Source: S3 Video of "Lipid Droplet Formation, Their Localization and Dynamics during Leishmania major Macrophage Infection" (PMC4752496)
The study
The authors infect bone marrow-derived macrophages from BALB/c mice with the parasite Leishmania major in culture, and study lipid-related genes and where lipid droplets (stores of neutral lipid) are found in the cells, and how they behave.

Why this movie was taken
It is the late-infection live recording; another movie covers early infection. Macrophages were infected for 24 h, extracellular parasites were washed off, and the live cells were stained with Bodipy 493/503 (green, neutral lipid, used to track lipid droplets). The caption says DsRed-expressing or wild-type parasites were used; the red objects seen here indicate the DsRed strain (red, parasites). Single two-colour panel, spinning-disk confocal at 37°C. Images were taken every 30 min, stated as for 18 h; the file has 30 frames, which would cover about 14.5 h at that interval, so the exact end time is unsure. No clock is printed. Scale bar 12 µm. Whether each frame is one plane or a projection is not stated.

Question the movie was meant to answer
Late in infection, where are the lipid droplets relative to the parasites and the rest of the cell, and what, if anything, changes over time?

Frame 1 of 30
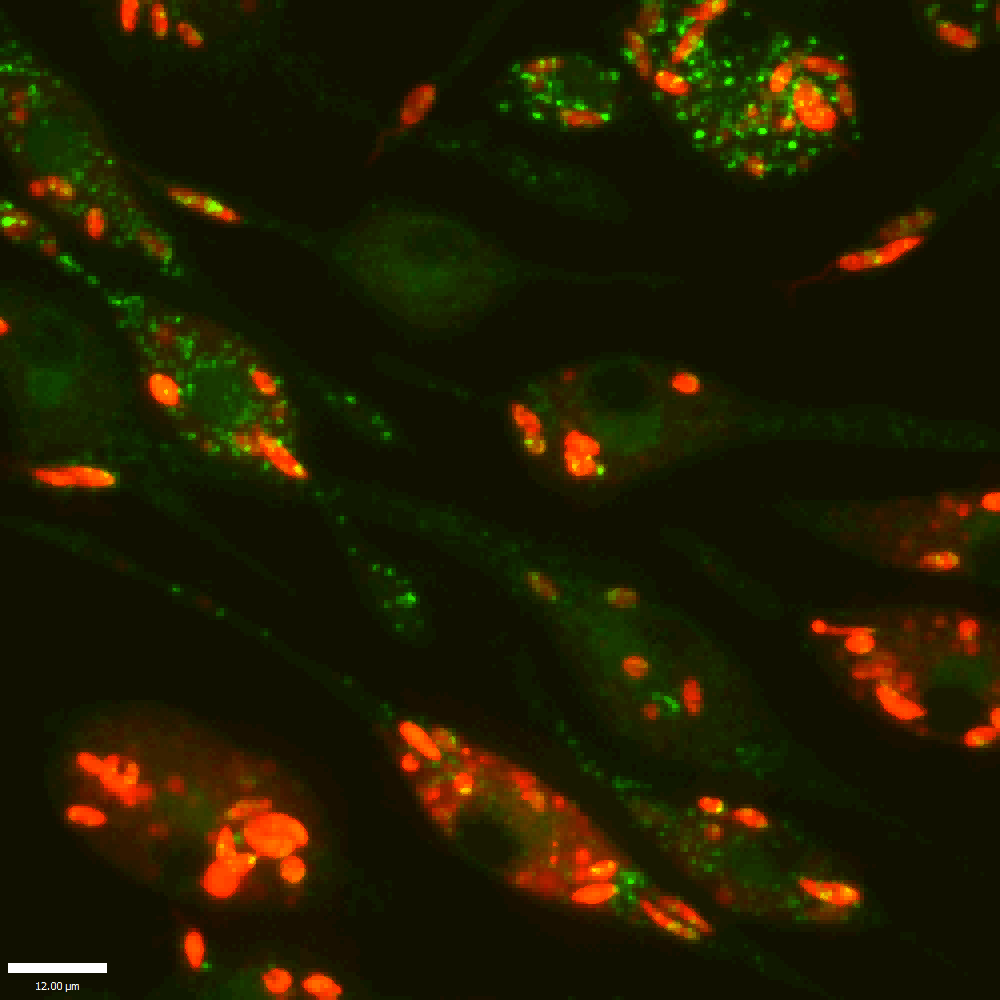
The system is a set of mouse macrophages carrying *Leishmania major* about a day after infection. In other work, engulfed flagellated promastigotes end up in phagolysosome-like vacuoles and shorten into round amastigotes. Lipid droplets bud from the endoplasmic reticulum and store triglycerides and sterol esters under a phospholipid monolayer; both host and parasite can make them. The recording asks where these stores lie relative to the parasites and whether that arrangement changes.

Most macrophages here hold several DsRed parasites around their nuclei. Many parasites are compact ovals, but others remain elongated, and a few at or beyond cell margins trail a flagellum-like thread, so transformation looks incomplete and some parasites may still be extracellular. Diffuse or fine DsRed signal in some macrophages could be protein released from degraded parasites, or autofluorescence.

Lipid storage differs sharply between neighbours. One rounded macrophage, itself holding many parasites, is packed with Bodipy-positive droplets throughout its cytoplasm, whereas a large oval macrophage that is also heavily parasitised has few, so parasite load alone does not set droplet number. A central macrophage without obvious parasites shows only faint diffuse Bodipy signal. Bodipy spots also coincide with many parasites, probably lipid inside them, though host droplets pressed against the vacuole, above or below the parasite, would look similar.

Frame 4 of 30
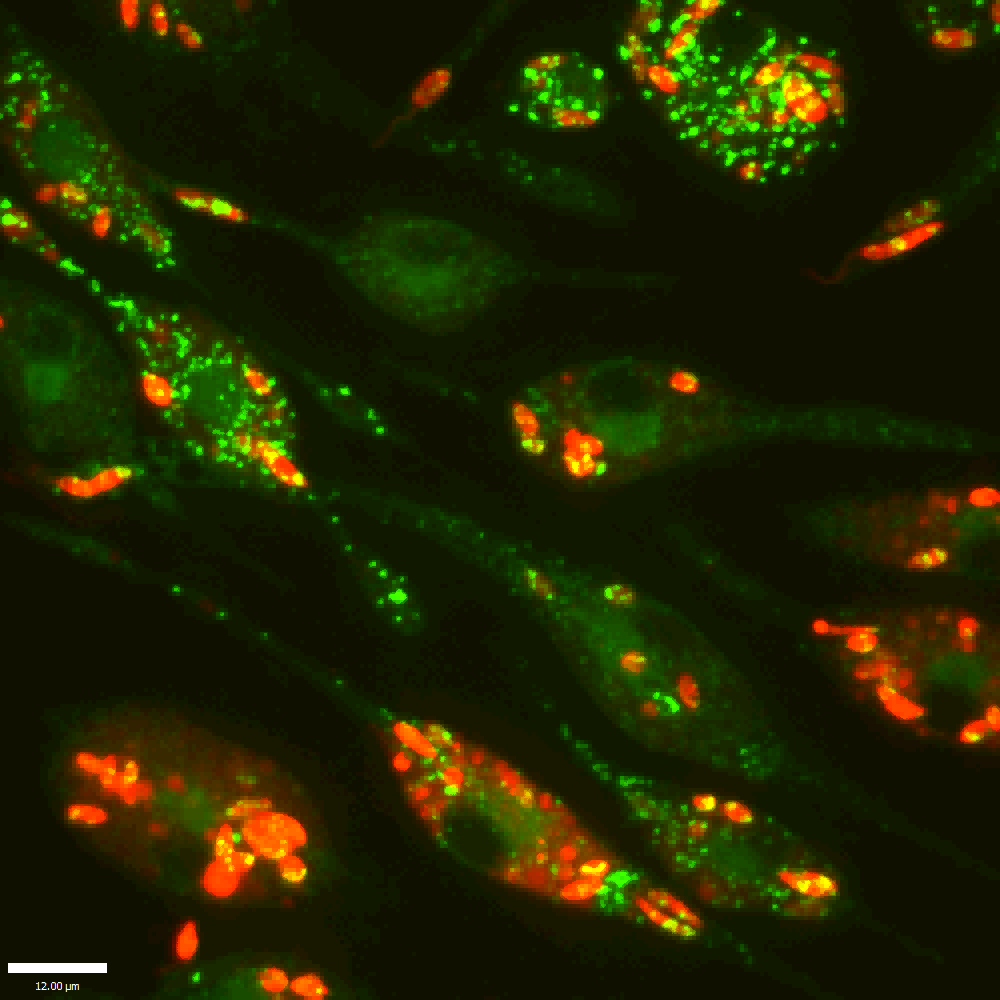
Bodipy-positive lipid becomes easier to detect in almost every macrophage over about 1.5 h, while the droplets mostly keep their places. The densely loaded rounded cell, its small neighbour and the spindle-shaped macrophages all brighten, and even the central cell without obvious parasites gains fine specks. Such a shared rise, including diffuse signal, probably reflects continued dye uptake at least in part; real lipid storage could add to it, but the movie cannot separate the two. DsRed shows no matching rise, which argues against a general focus or exposure change.

Lipid spots also sharpen at many parasites, often toward one end, and a droplet cluster persists between parasites in the tapered end of a heavily infected macrophage. Their stable pairing suggests real association, though not which side of the vacuole membrane holds the lipid.

Flagellum-bearing parasites shift only a few micrometres between frames. Free swimmers would probably have left, so these are likely attached to, or enclosed in, thin macrophage processes.

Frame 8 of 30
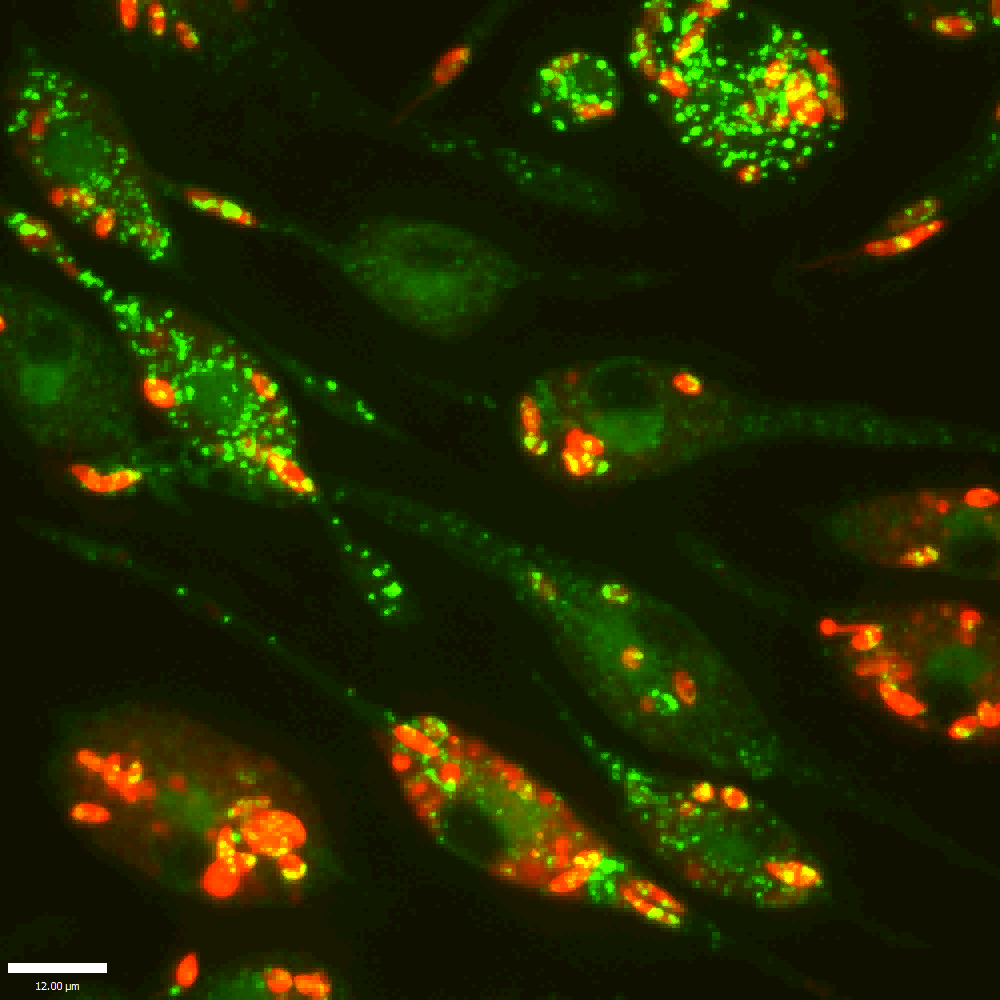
The macrophages keep their lipid and parasites in nearly the same arrangement over these 2 h, while the cells themselves slowly draw in. The tapered end of the heavily infected macrophage retracts by about 2 µm, and its droplet cluster and elongated parasites move with it in the same order. They are probably carried by the shortening cytoplasm rather than transported separately. Bodipy spots also follow individual parasites, including one in a thin process away from any cell body. That fits lipid inside the parasite, though a droplet tightly bound to the vacuole would also travel along.

Bodipy signal still rises, by roughly a quarter above background, but more slowly than before, as expected if dye uptake is nearing saturation. No clear wave of new droplets appears.

One flagellated parasite straightens its curled thread while its body stays put, consistent with a live but tethered cell. The other, lying in a thin macrophage process, slides almost 4 µm along that process with its flagellum trailing, more like cargo in host cytoplasm than a swimmer. An isolated parasite creeps 3–4 µm alongside a neighbouring infected macrophage, also far slower than swimming. No parasite visibly divides.

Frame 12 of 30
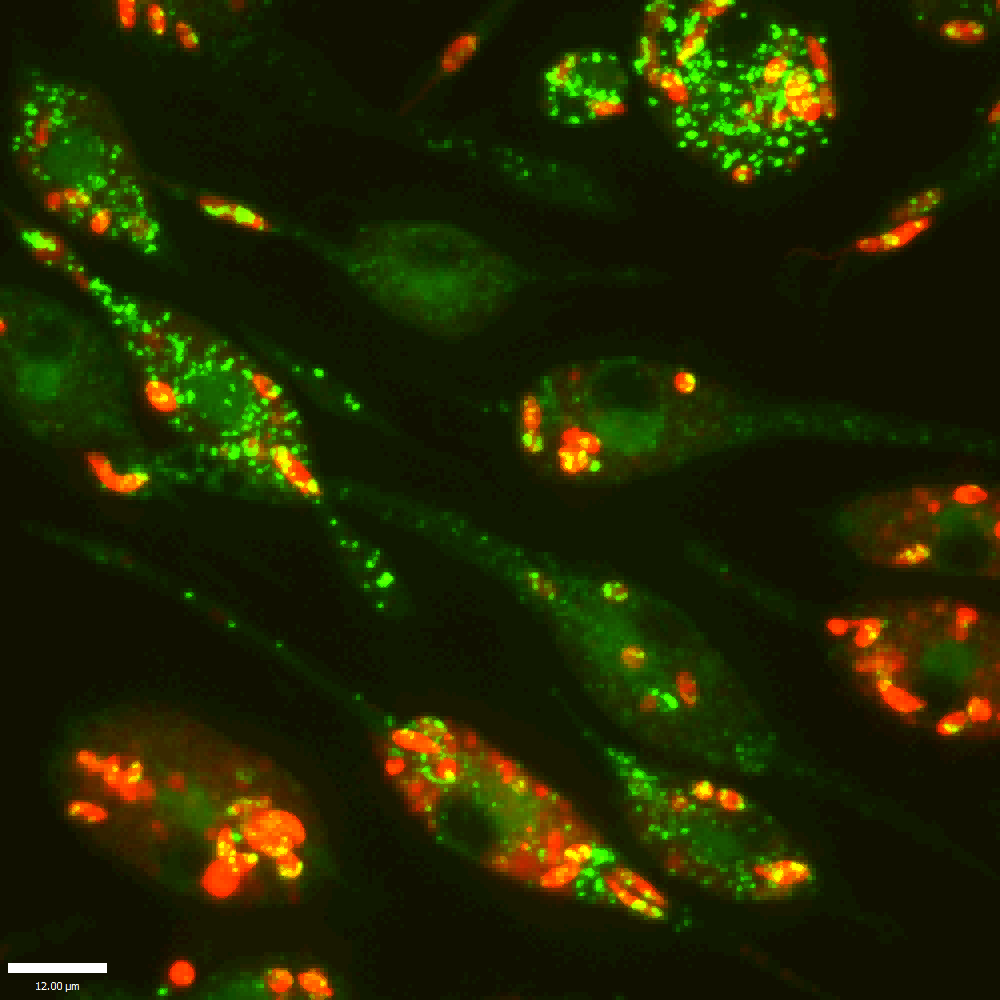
The macrophages continue to draw in their extensions, and the lipid and parasites inside travel with them. The fastest part is a thin thread beyond the tapered end of the heavily infected cell: a row of faint DsRed-channel specks in it moves 8–9 µm toward the cell in 2 h, keeping its order, while the tip itself retracts about 2 µm. This is probably a loosely attached retraction fibre; the specks may be vesicles holding parasite debris, or autofluorescent. The droplet-rich spindle cell shortens from both ends, the parasite in its upper process and the droplets in its lower one moving about 2.5 and 1.5 µm inward. Lipid beads in the long process of the heavily infected cell shift about 1 µm toward their cell. Because these movements run in different directions, stage drift cannot explain them. Actomyosin retraction or loosening adhesion is likely; imaging stress could contribute.

Bodipy signal no longer rises, so dye uptake has probably levelled off. Droplet-rich and droplet-poor neighbours stay distinct, with no visible lipid transfer.

The isolated parasite changes from pear-shaped to round within about an hour, and its flagellum-like thread is no longer visible. Its projected area stays near 9 µm², which argues against swelling, and the round profile is wider than the pear was, so simple tipping end-on fits poorly. It is probably rounding up, either transforming or dying. A tethered flagellate's thread bends into a new curve while its body barely shifts.

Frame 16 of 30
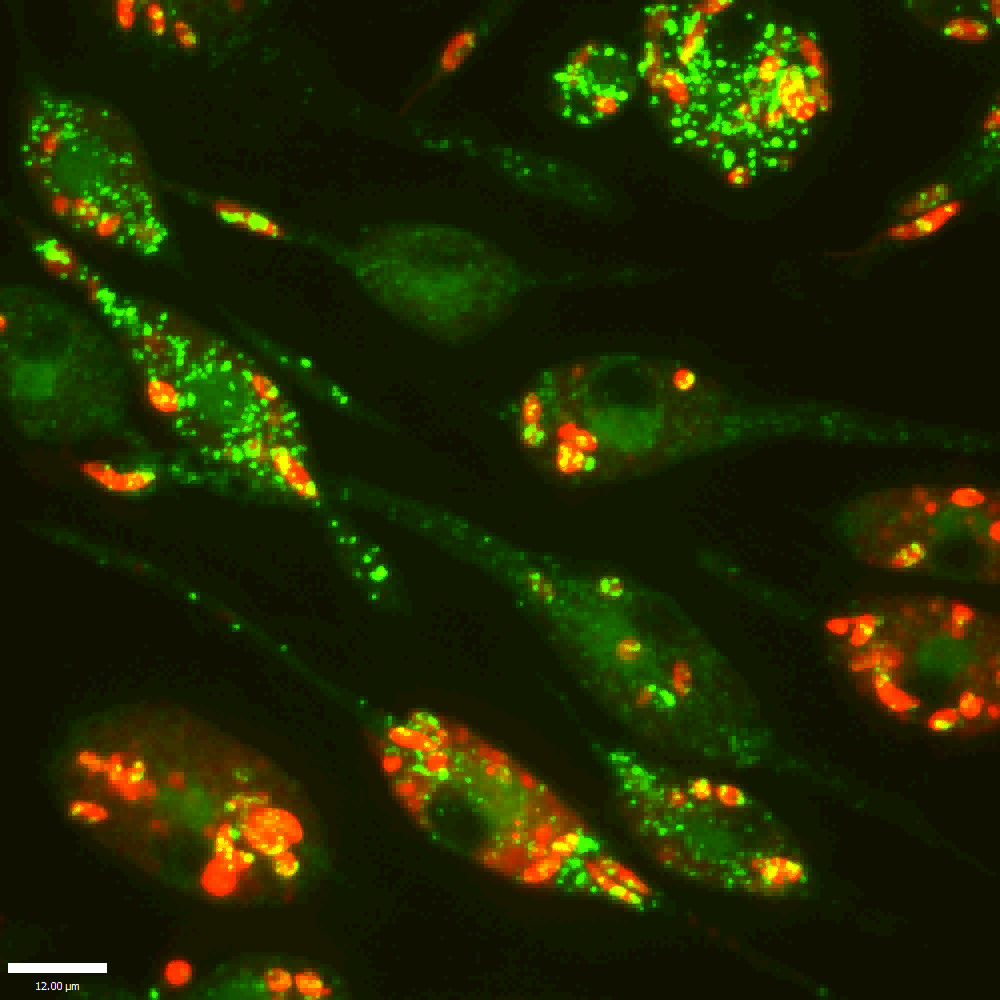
One flagellated parasite beside a macrophage process now slides about 4 µm along its own long axis over 2 h, while the lipid-spotted parasite next to it moves only about 1 µm. The Bodipy spot in its mid-body travels with it, strengthening the case that this lipid is inside the parasite or tightly bound to it rather than a chance overlap. The flagellum trails behind; since *Leishmania* promastigotes normally swim flagellum-first, the body is probably being pulled or carried by host membrane.

The macrophages continue to shorten. The droplet-rich cells draw in their processes by 1–2 µm, and the tapered end of the heavily infected macrophage retracts about 2.5 µm with its parasites and droplet cluster still in order. Its trailing thread is reeled in faster, its specks moving another 7 µm toward the cell, and a Bodipy bead follows into view behind them. The small droplet-rich cell beside the rounded macrophage closes the gap and touches it by about 7 h, without visible fusion or exchange of droplets.

Another parasite beside the spindle cell straightens from a bent shape, so it is probably alive. The parasite that rounded up keeps its shape and most of its DsRed, which argues against rapid lysis. Bodipy signal rises only by about a tenth, and cell-to-cell differences persist.

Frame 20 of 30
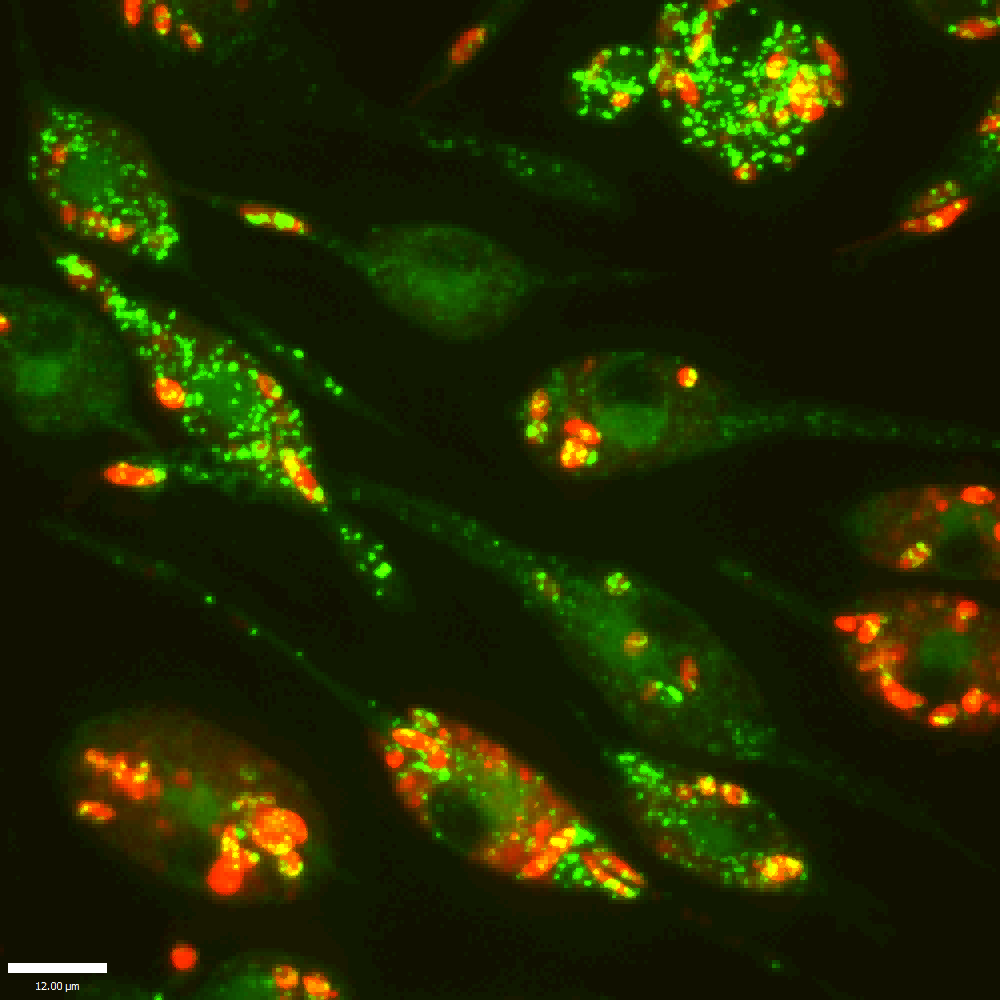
The macrophages keep pulling in their processes, and the parasites and droplets inside ride along. The thread trailing from the tapered end of the heavily infected cell still shortens fastest: its lipid bead and the specks ahead of it travel together about 7 µm toward the cell in 2 h. Allowing for a common shift of just under 1 µm, the parasite in the spindle cell's upper process moves about 2.5 µm and the lipid beads in the heavily infected cell's long process about 1.5 µm toward their own cell bodies, while two droplets in another thin process move about 2 µm the opposite way. Slow process retraction explains this better than motor transport, which normally moves droplets singly and much faster.

The parasite with two bright Bodipy spots advances steadily, about 2 µm net, toward the central macrophage, keeping both spots. It lies in a process that appears continuous with that cell, so this macrophage may be infected despite having few droplets.

The parasite beside the spindle cell straightens further and shortens by about 1 µm, with its lipid still at one end, so it is probably alive. The small droplet-rich cell now lies pressed against the rounded macrophage, and its outline becomes angular, but their droplets stay in separate groups. Lipid contrasts between cells persist, with no clear droplet formation or loss.

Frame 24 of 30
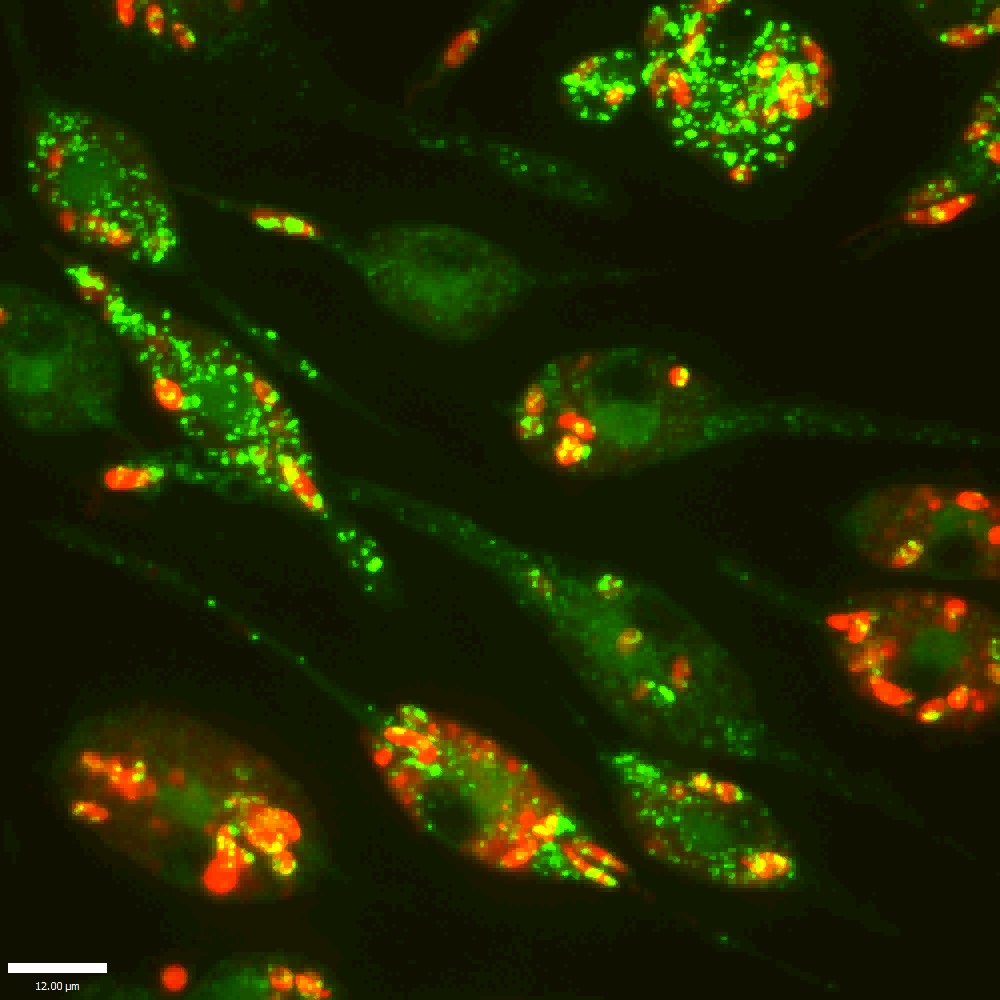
The macrophages are still withdrawing their thin extensions, and the loosest ones shorten fastest. The lipid bead in the fine thread trailing from the tapered end of the heavily infected cell moves a further 6–7 µm toward that cell in 2 h, and the specks ahead of it reach the tip, while the tip itself draws in only about 2 µm after allowing for a small shared shift. This fits a weakly attached retraction fibre being reeled in. Two droplets in another thin process also travel together 3–4 µm, keeping their spacing, as cargo in shortening cytoplasm would.

The two-spotted parasite continues 1–2 µm toward the central macrophage, and the parasite in the spindle cell's upper process moves about 2 µm toward its cell body, both with their lipid.

Within cell bodies, lipid spots stay paired with the same parasites, and droplet-rich and droplet-poor neighbours remain distinct. The isolated round parasite shifts 2–3 µm away from its neighbours but keeps its shape and DsRed, so passive displacement of a loosely held cell is likely.

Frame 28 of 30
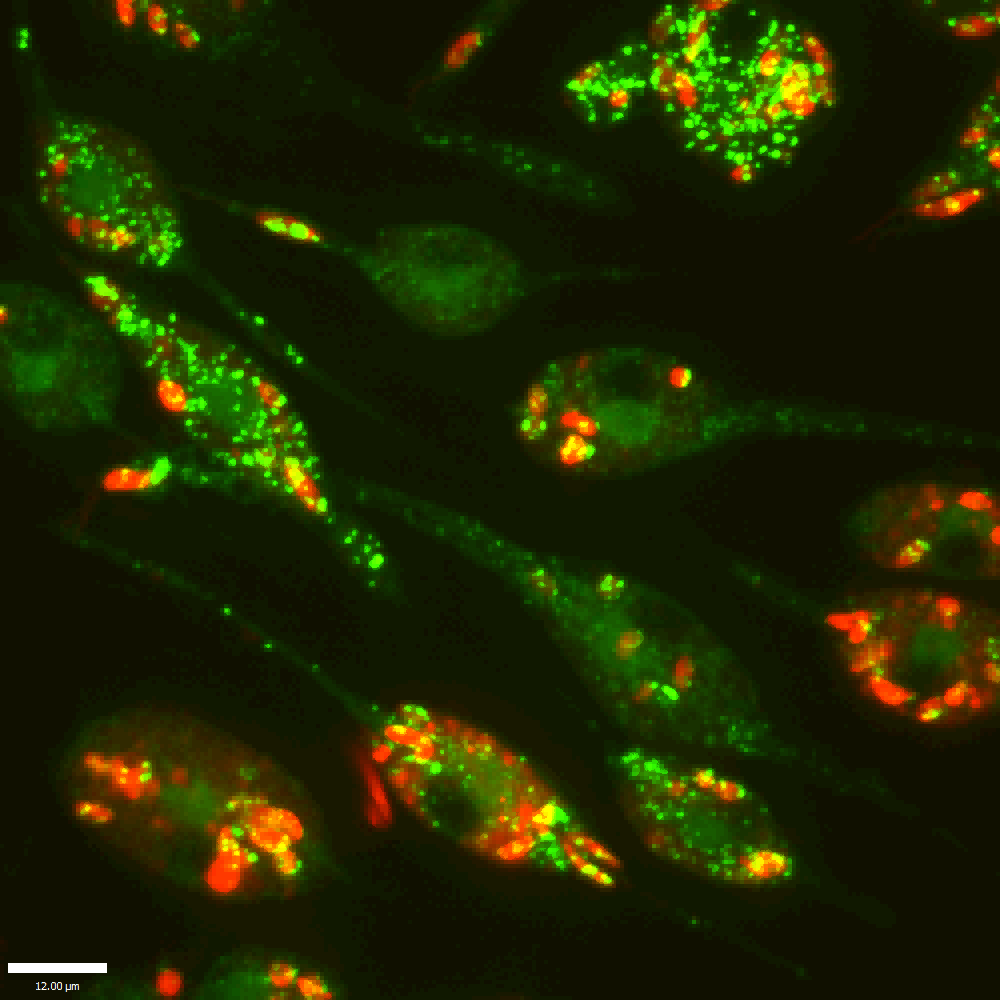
A long, slender parasite appears beside the heavily infected macrophage at about 13 h. Its body is about 10 µm long and tapers to a faint end, so promastigote-like. It was probably loose in the medium above: a survivor of the washing or one released from a host cell, though no macrophage visibly bursts. Its stay is seen only once, because the same DsRed image is repeated at the next time point. Bodipy, which does update, shows lipid beside it at first and none 30 min later, so it had probably already gone. A brief Bodipy-bright object elsewhere, 30 min before, may be another passing parasite. No engulfment is visible.

Elsewhere, retraction continues but the trailing thread slows, its bead moving about 4 µm toward its cell. Other lipid beads and the parasite in the spindle cell's upper process move about 2 µm. The paired droplets also move about 2 µm toward the droplet-rich oval macrophage, whose process now visibly carries them, and another droplet pair enters view in that cell's opposite thread, moving about 4 µm toward it in an hour.

The parasite beside the spindle cell shows a clear flagellum-like thread opposite its lipid-bearing end, so it probably remains incompletely transformed. The lipid at that end lengthens abruptly at the last time point and extends past the DsRed body, so part of it may be a host droplet. Droplet differences between macrophages persist.

